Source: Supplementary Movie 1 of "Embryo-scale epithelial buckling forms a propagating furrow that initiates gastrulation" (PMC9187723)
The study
The authors combine infrared femtosecond laser manipulation, light-sheet and confocal imaging and 3D computational modelling to ask which forces fold the ventral tissue (prospective mesoderm) of the Drosophila embryo at the start of gastrulation.

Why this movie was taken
It examines the laser ablation method. In a living Sqh::mCherry; Spider::GFP embryo, the apical actomyosin network is targeted with a 950 nm femtosecond laser along the dorso-ventral axis, across the ventral tissue. Sqh::mCherry labels the myosin II regulatory light chain; Spider::GFP labels cell membranes. Three panels show the same field: judging by the colours, left is myosin II (grey), middle is membrane (grey) and right is the merge (myosin red, membrane green); the panels carry no labels. The view is of the apical surface by confocal microscopy on a 40x objective. The printed clock, apparently min:s, runs from -00:03 to 04:25; zero is presumably the ablation. The focus was changed by hand at 3:41. Scale bar 10 µm.

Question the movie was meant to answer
What happens to the myosin network and to the cell membranes in and around the targeted region after laser ablation, and over what time?

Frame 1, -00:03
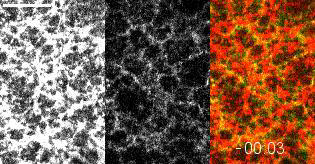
The ventral cells have already built a contractile myosin layer across their apical surfaces, so the tissue is probably entering or undergoing apical constriction. Sqh::mCherry forms thick strands and patches that cover much of the apices and link into a mesh spanning many cells, with myosin-poor gaps between them. Spider::GFP outlines small, uneven apices a few micrometres across, and much of the myosin lies inside these outlines as well as along them. The membrane signal is faint and patchy, perhaps because the apices are curved or ruffled and leave the focal plane. The myosin display is saturated, so differences in its level cannot be read.

From other work, Twist and Snail activate Fog and T48 signalling, which acts through RhoGEF2, Rho1 and Rho kinase to switch on medioapical myosin. Myosin pulls on actin anchored at adherens junctions, shrinking each apex and coupling cells into a sheet under tension, which is higher along the anterior-posterior axis.

The laser is about to cut this network along the dorso-ventral axis. If it carries tension, its edges should recoil. The membrane marker will help show whether cells survive the cut, and any return of myosin will show how fast they rebuild the network. A single frame cannot show tension or constriction rate.

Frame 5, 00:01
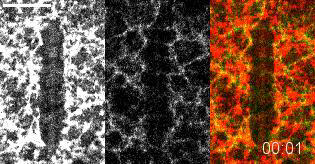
The ventral cells' myosin layer was cut between -00:01 and 00:00, and the network recoiled at once. Sqh::mCherry disappears from a dorso-ventral strip roughly 28 µm long, which then widens from about 3.5 to 5 µm by 00:01. Both flanks retreat and nearby myosin patches shift outward with them. Bleaching alone would darken the strip but not move its neighbours, so the network was probably severed while under tension along the anterior-posterior axis. The fast opening probably reflects release of stored elastic stress, slowed by cytoplasmic drag, rather than new contraction. This movie has no cut in the other direction, so it cannot show anisotropy itself; elsewhere, cuts of similar length at this stage recoiled about twice as fast along the anterior-posterior axis as along the dorso-ventral one (PMC5440693).

Spider::GFP also dims in the strip, but cell outlines beside it stay intact, and a few faint junctions seem to cross its upper part by 00:01. The laser may therefore have spared membranes, with dimming from bleaching or lost apical signal, but rupture cannot yet be excluded. No myosin has returned.

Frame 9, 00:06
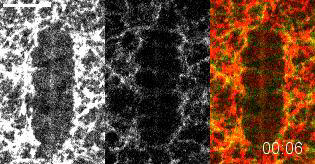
The severed myosin network keeps recoiling but is losing speed, as expected when stored elastic tension relaxes against viscous drag. The myosin-free strip widens from about 5 to 8.5 µm, with most of the gain in the first two seconds. Both flanks retreat by similar amounts, about 2 µm each, while the strip's length barely changes, so release is mainly along the anterior-posterior axis, partly because the cut is long and narrow.

Spider::GFP outlines beside the strip move outward with the myosin, showing that network and cell borders are mechanically coupled. Several faint junctions now span the strip from flank to flank, and its edges bulge between some of them. The cut cells have thus probably kept their borders and are being stretched passively by intact neighbours. This strengthens the case against gross membrane rupture, though small, quickly sealed holes would be missed.

No myosin strands have re-formed inside; the weak, diffuse signal there could be cytoplasmic Sqh::mCherry or background.

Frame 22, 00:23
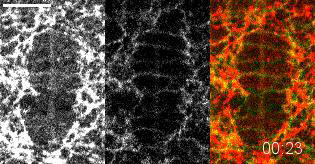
The recoil is now slow: the myosin-free region gains about 2.5 µm in 17 seconds, reaching roughly 11 µm, far slower than in the first seconds. Most releasable tension has probably dissipated, leaving viscous creep under pull from the intact network. The gap grows oval because its middle widens while uncut myosin holds its ends. Its upper end is not still, however: that end and the tissue beyond it move almost 1 µm into the wound, while the lower end barely moves. The ventral tissue is therefore probably converging dorso-ventrally even as the cut opens along the other axis.

Spider::GFP now resolves a ladder of about eight cell borders bridging the flanks, some 2–3 µm apart. The targeted cells are therefore still partitioned and stretched along the anterior-posterior axis, which argues strongly against gross rupture. Their clearer borders probably reflect unbleached marker moving in, although tautening or a focal shift could contribute.

Earlier in the interval, diffuse Sqh::mCherry dips along some borders, favouring a cytoplasmic pool inside intact cells. By 00:20, a thin myosin line follows one border across the gap, having first appeared as a spur from one flank. It may be early junctional myosin recovery or a stretched strand. No medioapical mesh has returned.

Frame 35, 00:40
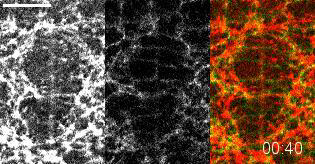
The recoil has almost stopped and the cut cells appear to be starting to rebuild myosin along their borders. The myosin-poor region gains only about 1 µm at its widest, reaching roughly 12 µm, while residual pull from the flanks is probably nearly balanced by tissue resistance. Its upper edge moves in by almost another 1 µm together with the cell borders there, so tissue convergence accounts for part of the advance at that end; at the lower end, where borders hardly move, myosin itself fills in.

Small Sqh::mCherry spots become more frequent in the upper part of the region, several strung in rows. The first bridging line fades from about 00:26. A second then forms from another flank spur on a different border, several micrometres nearer the lower end, and by 00:40 it reaches the opposite flank. The flanks have not closed, so local recruitment is more likely than sliding of old network, though a focal change could contribute. It probably reflects renewed junction-associated assembly that comes and goes; no medioapical mesh has returned.

Spider::GFP borders persist, especially in the upper half, so the cells remain partitioned. From about 00:31 one compartment between two of these borders becomes closed off near the cut line, holds diffuse Sqh::mCherry and begins to round up. The midline stripe itself stays fixed in both channels while borders slide past it, so it is probably a laser mark.

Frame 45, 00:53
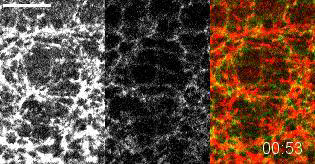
The ventral cells are now rebuilding myosin in the ablated region, mainly from its dorso-ventral ends, while recoil has effectively ended. The gap's widest part stays near 11–12 µm. At its upper end, Sqh::mCherry patches consolidate into a continuous band along the anterior-posterior axis. Just inside it, short fragments visible by about 00:46 extend into a strand several micrometres long that joins one flank by 00:53. Myosin also encroaches on the lower end, and the second bridging line persists. Because the flanks have not closed in, local recruitment and assembly, probably Rho kinase-driven, explain this better than the old network sliding back, although focus could contribute and the upper band is also being carried inward by the converging tissue.

The strands run roughly parallel to the Spider::GFP borders, suggesting junction-associated recovery; the centre still lacks a medioapical mesh. The closed central compartment has become rounder, with diffuse Sqh::mCherry inside. It may be a cell apex or bleb bulging where the cortex is weak. Its edge near the cut line is now curved, unlike the straight, fixed laser mark beside it, so that edge is probably a real membrane border.

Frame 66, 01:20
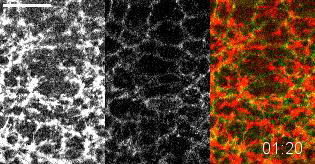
The ventral cells are restoring actomyosin by filling the wound in from its ends, so recovery is spatially uneven. In the lower half, Sqh::mCherry strands and patches now divide most of the former myosin-poor area into a mesh with small gaps. The upper half still holds a depleted pocket about 10 µm across, but patches are enlarging at its flanks and one strand pushes inward. Since the pocket's sides have moved in little, new recruitment and assembly probably still dominate over the flanks pulling together. Along the other axis the wound does shorten: the tissue at its upper end moves in by roughly 1.4 µm while the lower end stays put, so dorso-ventral convergence continues.

The anterior-posterior band at the upper end did not last: it fragments and fades by about 01:06, leaving a thinner line just inside. It may have been a transient contractile structure, though sharper Spider::GFP outlines there also suggest a change in focal depth.

Those outlines now enclose several elongated cells across the pocket, further evidence that they survived. The rounded compartment keeps its shape until about 01:07, then shrinks between its neighbours and is lost by about 01:14, having lasted roughly 40 seconds. A wider cell occupies much of its place. A transient bulge or bleb, or an apex squeezed from the plane, would fit better than a lasting change in cell shape.

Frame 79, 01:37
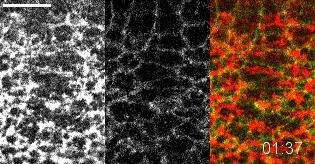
The ablated cells are bridging their largest remaining myosin-poor pocket from the flanks. A short Sqh::mCherry patch on one side lengthens inward along the anterior-posterior axis from about 01:23, and by 01:37 a thin, uneven strand spans the pocket. It appears to run partly inside an elongated Spider::GFP outline, not strictly on a border, so some apical, non-junctional myosin may be returning; a depth difference between the markers could mislead here. The remaining lower pocket narrows modestly, to about 7 µm, mainly from that same flank, so contraction may now be adding to local assembly.

Dorso-ventral convergence speeds up: tissue at the upper end shifts 1.5–2 µm toward the pocket, carrying the older strand there with it, while tissue near the lower end moves little or slightly the other way. This gradient means the cells between narrow along that axis, which uniform drift would not produce. Farther out, cell outlines become longer and straighter along the dorso-ventral axis. Neighbouring cells are probably being stretched toward the constricting ventral tissue, as reported at this stage (PMC8896829), although sloping focus could contribute. Borders across the pocket remain intact.

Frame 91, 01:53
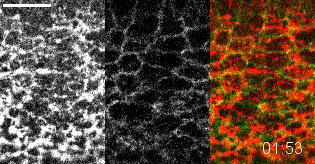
The recovering cells strengthen one myosin link across the cut while other parts of the mesh loosen, so repair is not a steady refill. From about 01:42 to 01:45, the strand that recently bridged the pocket thickens to roughly 1 µm, then joins a line continuing into one flank. Sqh::mCherry follows the border between two cells in that flank, but crosses an elongated Spider::GFP outline in the wound. This supports the earlier suggestion of apical, non-junctional myosin, and the straight cable may be reconnecting tension along the anterior-posterior axis.

The pocket just beyond the cable fills with weak spots and short fragments, with little inward flank movement. Two dense central patches meanwhile shrink and break up by 01:53. They may be disassembling, as pulsed apical myosin does in these cells, but Spider::GFP outlines sharpen nearby as flank myosin thins toward cell edges, so the plane may now lie slightly deeper. Those closed outlines show the cells remain intact.

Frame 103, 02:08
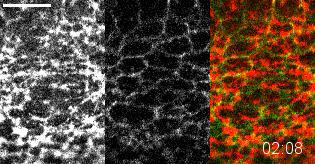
The ventral cells multiply parallel myosin strands around the single cable while losing myosin again from the wound just below it. Around 02:00 the cable reaches farther toward the opposite flank, but it is more fragmented by 02:08. From about 02:00, Sqh::mCherry spots on its lower side gather into a second short anterior-posterior strand, and by 02:06–02:08 small aligned fragments multiply above it. The flanks move in little, so local recruitment and assembly probably still dominate. The common alignment may mean that restored anterior-posterior tension orients actomyosin, although elongated cell borders could guide it equally well.

Below the new strand, many of the spots and links that partly filled the central wound disappear, and a myosin-poor pocket reopens while the flanks beside it stay bright. Recovery there was thus only provisional: the new assemblies probably turned over faster than they were replaced. Spider::GFP also weakens in the pocket, so apices leaving the plane locally could contribute.

Spider::GFP outlines above the pocket stay closed, and a fairly round cell beside the wound flattens, losing roughly 0.6 µm dorso-ventrally while lengthening anterior-posteriorly. Myosin at the upper end moves nearly 1 µm toward the cable. Dorso-ventral narrowing thus continues despite the cut, as expected of anisotropic apical constriction, but a slight focal shift could also change these outlines.

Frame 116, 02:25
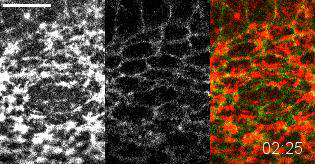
The recovering cells consolidate scattered myosin into a few discrete anterior-posterior strands, mostly by about 02:20. Above the cable, many fine Sqh::mCherry fragments merge into one or two thicker strands. Below it, the short strand seen earlier thickens and persists, while the cable becomes a row of patches. Short filaments probably coalesce under contraction and tension here, and the load may be shared among several strands.

The reopened pocket below the strands deepens to its emptiest, about 11 µm long with only weak spots, while its flanks stay bright and do not close in. A Spider::GFP-outlined apex inside it has become larger and longer along the anterior-posterior axis, so cells with little myosin are probably being stretched by better-recovered neighbours. Membrane loss does not explain the setback; some cells may locally lack cortical actin or Rho activity.

Toward the upper end, myosin gathers by 02:20 near both ends of one elongated cell, leaving its centre dark, which may be junctional recruitment or a slightly deeper plane. Borders there move 0.6–1 µm toward the cable, those nearer it move less, and tissue below the pocket moves about 0.5 µm the opposite way. The cells between therefore narrow dorso-ventrally. Motion from both sides means tissue convergence toward a line near the lower wound, probably the ventral midline, rather than drift.

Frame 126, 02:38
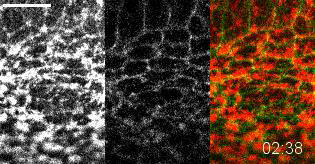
The ventral cells begin to invade the large central myosin-poor pocket from within, while the anterior-posterior strands beside it hold and probably carry the restored load. From about 02:32, weak Sqh::mCherry spots near the pocket's centre gather into a short, broken row that persists at 02:38, with grainy signal around it. The pocket's flanks hardly move, so local assembly again explains this better than sliding of old network. Not every link lasts: the thin oblique strand from one flank into the pocket's lower edge breaks up by about 02:29, so turnover continues alongside assembly. Below the pocket, a narrower gap stays empty.

At the upper end, Spider::GFP borders shift another 0.6 µm or so toward the wound, those near the strands move little, and tissue below the wound moves slightly the other way, so dorso-ventral convergence continues. Sharper outlines and a diffuse rise in Sqh::mCherry in the stretched neighbouring cells could mean a slightly deeper plane there, rather than new myosin recruitment. Borders in the lower wound blur, so cell shapes there cannot be judged.

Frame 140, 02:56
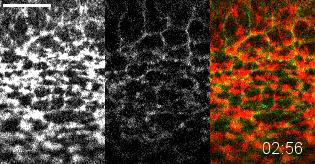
The cut cells turn the central myosin-poor pocket into a network. At 02:45 thin Sqh::mCherry threads cross it, from about 02:47 transverse links divide it, and by 02:56 they thicken into a mesh of roughly 2–4 µm gaps. The flanks do not close in, so local assembly still dominates. The links now run in both directions, suggesting a connected network is returning, though junctional and medioapical myosin cannot be separated where Spider::GFP is blurred.

The narrower gap below, about 10 µm long, persists. A faint Spider::GFP border follows one edge by 02:56, so the gap may be one or more stretched apices lagging in recovery.

Toward the upper end, inner borders move 0.7–1 µm toward the wound while outer ones move less. The outermost row therefore widens dorso-ventrally, probably pulled by converging inner cells. Myosin there now arches along cell borders, leaving clearer interiors; junctional enrichment or a slightly deeper plane could explain this.

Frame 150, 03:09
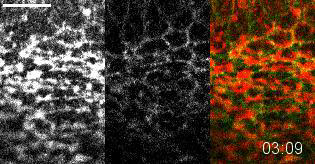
The ventral cells appear to reorganise their rebuilt network rather than simply adding to it. The transverse Sqh::mCherry links that divided the central wound thin and break from about 03:00, and by 03:09 anterior-posterior strands dominate again. The two-directional mesh may therefore have been short-lived, perhaps because links along the less tense dorso-ventral axis turn over faster. The wound is starting to dim, however, and loss of focus would hide thin links before thick strands. In one flank, a broad myosin area condenses into a compact patch about 2.5 µm long while its surroundings thin, suggesting local contraction.

Toward the upper end, one Spider::GFP-outlined cell flattens dorso-ventrally, from roughly 3.5 to 2.7 µm, as its outer border and the myosin arch along it move about 1 µm toward the wound. Convergence thus continues.

The lagging lower gap becomes hazy with weak fragments, and beside it myosin forms a ring about 5 µm across, perhaps around one apex. Both markers blur and dim there, so that tissue is probably leaving the focal plane, by curving inward or drifting; recovery there cannot be judged.

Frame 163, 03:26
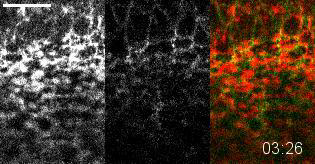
The ventral cells keep converging while their apical surface probably starts to curve inward. Toward the upper end, the Sqh::mCherry-rich edge shifts roughly 1 µm toward the wound, while fainter myosin patches in and beyond the lower wound move about 0.5 µm the opposite way, so tissue approaches the ventral midline from both sides. One small Spider::GFP-outlined cell near the upper end shrinks along both axes, from about 4.7 by 3.4 to 3.8 by 2.5 µm, consistent with apical constriction. The neighbouring cells outside stay drawn out dorso-ventrally, as expected of tissue being pulled in.

From about 03:21, a dorso-ventral myosin link joins the anterior-posterior bands beside that cell. It partly follows the cell's side border, so junctional myosin probably contributes. In the central wound, the parallel strands gradually fragment, most clearly by 03:24.

Both markers fade progressively through the lower half, including the ring I noted. This spread suggests tissue leaving the focal plane rather than local myosin disassembly. Outer cells resolved as clear-centred outlines while ventral cells blur, together with two-sided convergence, fit a surface sinking toward a furrow; tilt or axial drift could add to the fading but not to the convergence. Repair in the lower wound therefore cannot be judged.

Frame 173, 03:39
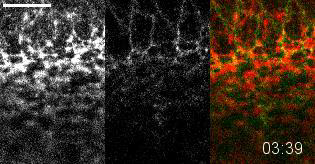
The ventral cells continue to converge while the wounded tissue drops further out of view. Toward the upper end, the inner edge of the outer cell row advances roughly 0.5–1 µm toward the wound. The small Spider::GFP-outlined cell there moves with it and flattens slightly more dorso-ventrally without clearly narrowing along the anterior-posterior axis. A neighbour just outside now shows both ends, about 8 by 4.5 µm, confirming that outer cells are drawn out, probably by pull from constricting cells.

Sqh::mCherry remains strong only in a narrowing band beside those cells, where the dorso-ventral link persists and myosin-poor interiors look clearer. Thin myosin lines also follow some long borders of the outer cells, either junctional myosin or a plane now crossing them below their apices.

The central strands and lower half keep fading together in both markers, again favouring sinking or drift over network disassembly. The manual refocus two seconds from now should test this; recovery in the lower wound cannot be judged yet.

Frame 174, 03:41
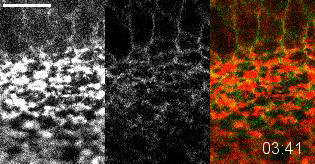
The ventral cells had kept a dense actomyosin network while it was out of view. Within the two seconds of the manual refocus, Sqh::mCherry reappears across most of the formerly faded tissue, far too fast and widely for reassembly. Thick patches and anterior-posterior strands now cross the former cut, with no continuous myosin-free strip, so the central wound has largely reconnected within about 3 min 40 s. The fading I followed from about 03:09, including probably the strand fragmentation near 03:24, was therefore mostly loss of focus.

The outer cells now lack most of their surface myosin but show smooth Spider::GFP side borders, so the plane is probably deeper, crossing them below their apices while meeting ventral apices. The ventral surface thus lies lower, and the authors' movie legend likewise says the refocus followed the network moving inward. The dimmest tissue forms a band short of the field's far edge, and diffuse myosin signal rises again beyond it. That pattern fits a trough with a higher side beyond it better than a simple tilt, though only the margin of that side is in view. Between the strands, myosin-poor gaps a few micrometres long probably mark elongated apices or uneven repair. The lower tissue remains dim and its borders blurred, so recovery there is still uncertain.

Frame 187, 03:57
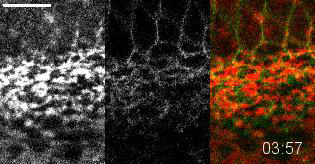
The ventral cells keep a connected myosin network across the former cut, reshaping it locally. Thick anterior-posterior Sqh::mCherry strands persist through the upper and central wound with no broad myosin-free strip returning, so the refocused view was not a passing glimpse. In one flank, a dense patch rounds up from about 03:50 and by 03:57 resembles a ring about 4 µm across with a dimmer centre. This may be myosin around one small apex, or a patch partly losing intensity as focus shifts.

Just outside the network, Spider::GFP outlines become clearer, including one cell with an arched outer border. Sqh::mCherry strengthens along two outer-cell side borders from about 03:46, suggesting junctional or lateral myosin, though a plane shift could reveal it too.

Toward the lower wound, both markers weaken while several myosin patches hold their positions. This again fits tissue sinking or tilting out of focus more than network loss, so recovery there remains unresolved.

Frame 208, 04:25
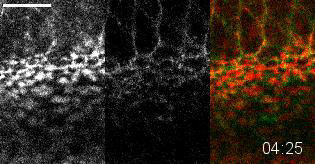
The ventral cells line up part of their rebuilt myosin into a straight cable along the anterior-posterior axis, while the tissue beyond it drops out of focus. Around 04:10 to 04:16, uneven Sqh::mCherry patches near the upper end of the former cut join into a thin, nearly continuous strand that persists at 04:25. Contraction under tension probably aligns it, although a deeper plane crossing cell borders could add to its sharpness. The cable holds its place while Spider::GFP borders of the outer row approach by about 1 µm, and one outer cell now shows a tapered inner end about 5 µm wide, consistent with continuing convergence and pull on neighbours.

The ring I noted blurs into an oval haze without moving, and both markers fade progressively below it, so sinking or tilting again explains this better than disassembly. The movie thus supports fast recoil, surviving cells and central reconnection within minutes, but leaves repair in the lowest wound unresolved.

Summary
Ventral cells couple their apical actomyosin into a supracellular, contractile network anchored to their borders. Before the cut, Sqh::mCherry formed a mesh spanning many apices (-00:03). Ablation removed myosin from a dorso-ventral strip about 28 µm long, which widened from 3.5 to 8.5 µm by 00:06 and roughly 12 µm by 00:40. This decelerating recoil indicates that the network was under tension, probably stored elastically and resisted by viscous drag. Spider::GFP borders spanned the gap, so the cut cells evidently remained partitioned. Myosin returned from about 00:20–00:40, first as thin, transient lines on borders, then from the wound's ends (00:53–01:20) and as anterior-posterior strands (01:37–02:38). Recovery was not steady: a central pocket lost myosin again at 01:53–02:25 before refilling by 02:56. Because the flanks moved in little, local recruitment and assembly probably dominated. Meanwhile the tissue converged dorso-ventrally within seconds of the cut and throughout, later visibly from both sides, and outer cells were drawn out. The surface probably sank into a furrow. Refocusing at 03:41 showed strands across the central wound, and a cable persisted at 04:25.

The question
The movie answers this partly. Myosin disappears at 00:00, the network recoils mostly within about six seconds, and recoil effectively ends by 00:40–00:53. Recovery begins within the first minute, suffers a local setback near 02:00, and largely reconnects the central wound by 03:41. Membrane signal dims at the cut, but borders bridge it by 00:23 and closed outlines persist around the cable at 02:08, arguing strongly against gross rupture; small, quickly sealed holes could be missed. Cells around the cut move with the recoil and stay intact. Fading in both markers at 03:26 and 04:25 leaves recovery in the lowest wound unresolved. Saturated myosin and one embryo prevent measuring complete recovery or its typical rate.

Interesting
First, repair favours anterior-posterior strands. In the upper wound they are more strongly aligned than the mesh before the cut or most of the uncut flank beside them (01:37–02:56), while transverse links were seen only briefly. Restored tension may orient actomyosin: in other work, changing tissue geometry or cutting the network redirected its fibres (PMC5440693). I am moderately confident of the pattern but not of the cause, since elongated borders could guide strands. Cuts at other angles, with actin and junction markers and recoil measurements, would test this.

Second, one myosin-poor compartment closes off from about 00:31, rounds up and is lost by about 01:14. It may be a bleb where cortex is weak, but confidence is low because focus also changed. Fast volumetric imaging of membrane and F-actin would tell.

Third, convergence hardly pauses for the cut: the wound's upper end moves in by about 1 µm every 20 seconds, and from about 02:08 tissue below clearly moves the opposite way (02:08–04:25). One cut may leave enough contractile tissue, or the rebuilt network may sustain it. The authors' Supplementary Movie 2 shows that periodic ablation over a ventral grid makes internalisation fail, so recovery between cuts probably matters. I am confident of narrowing and fairly confident of sinking, because signal beyond the dim band rises again at the field's edge and the legend describes the network moving inward. Light-sheet tracking of embryos cut once, repeatedly or not at all could separate these.

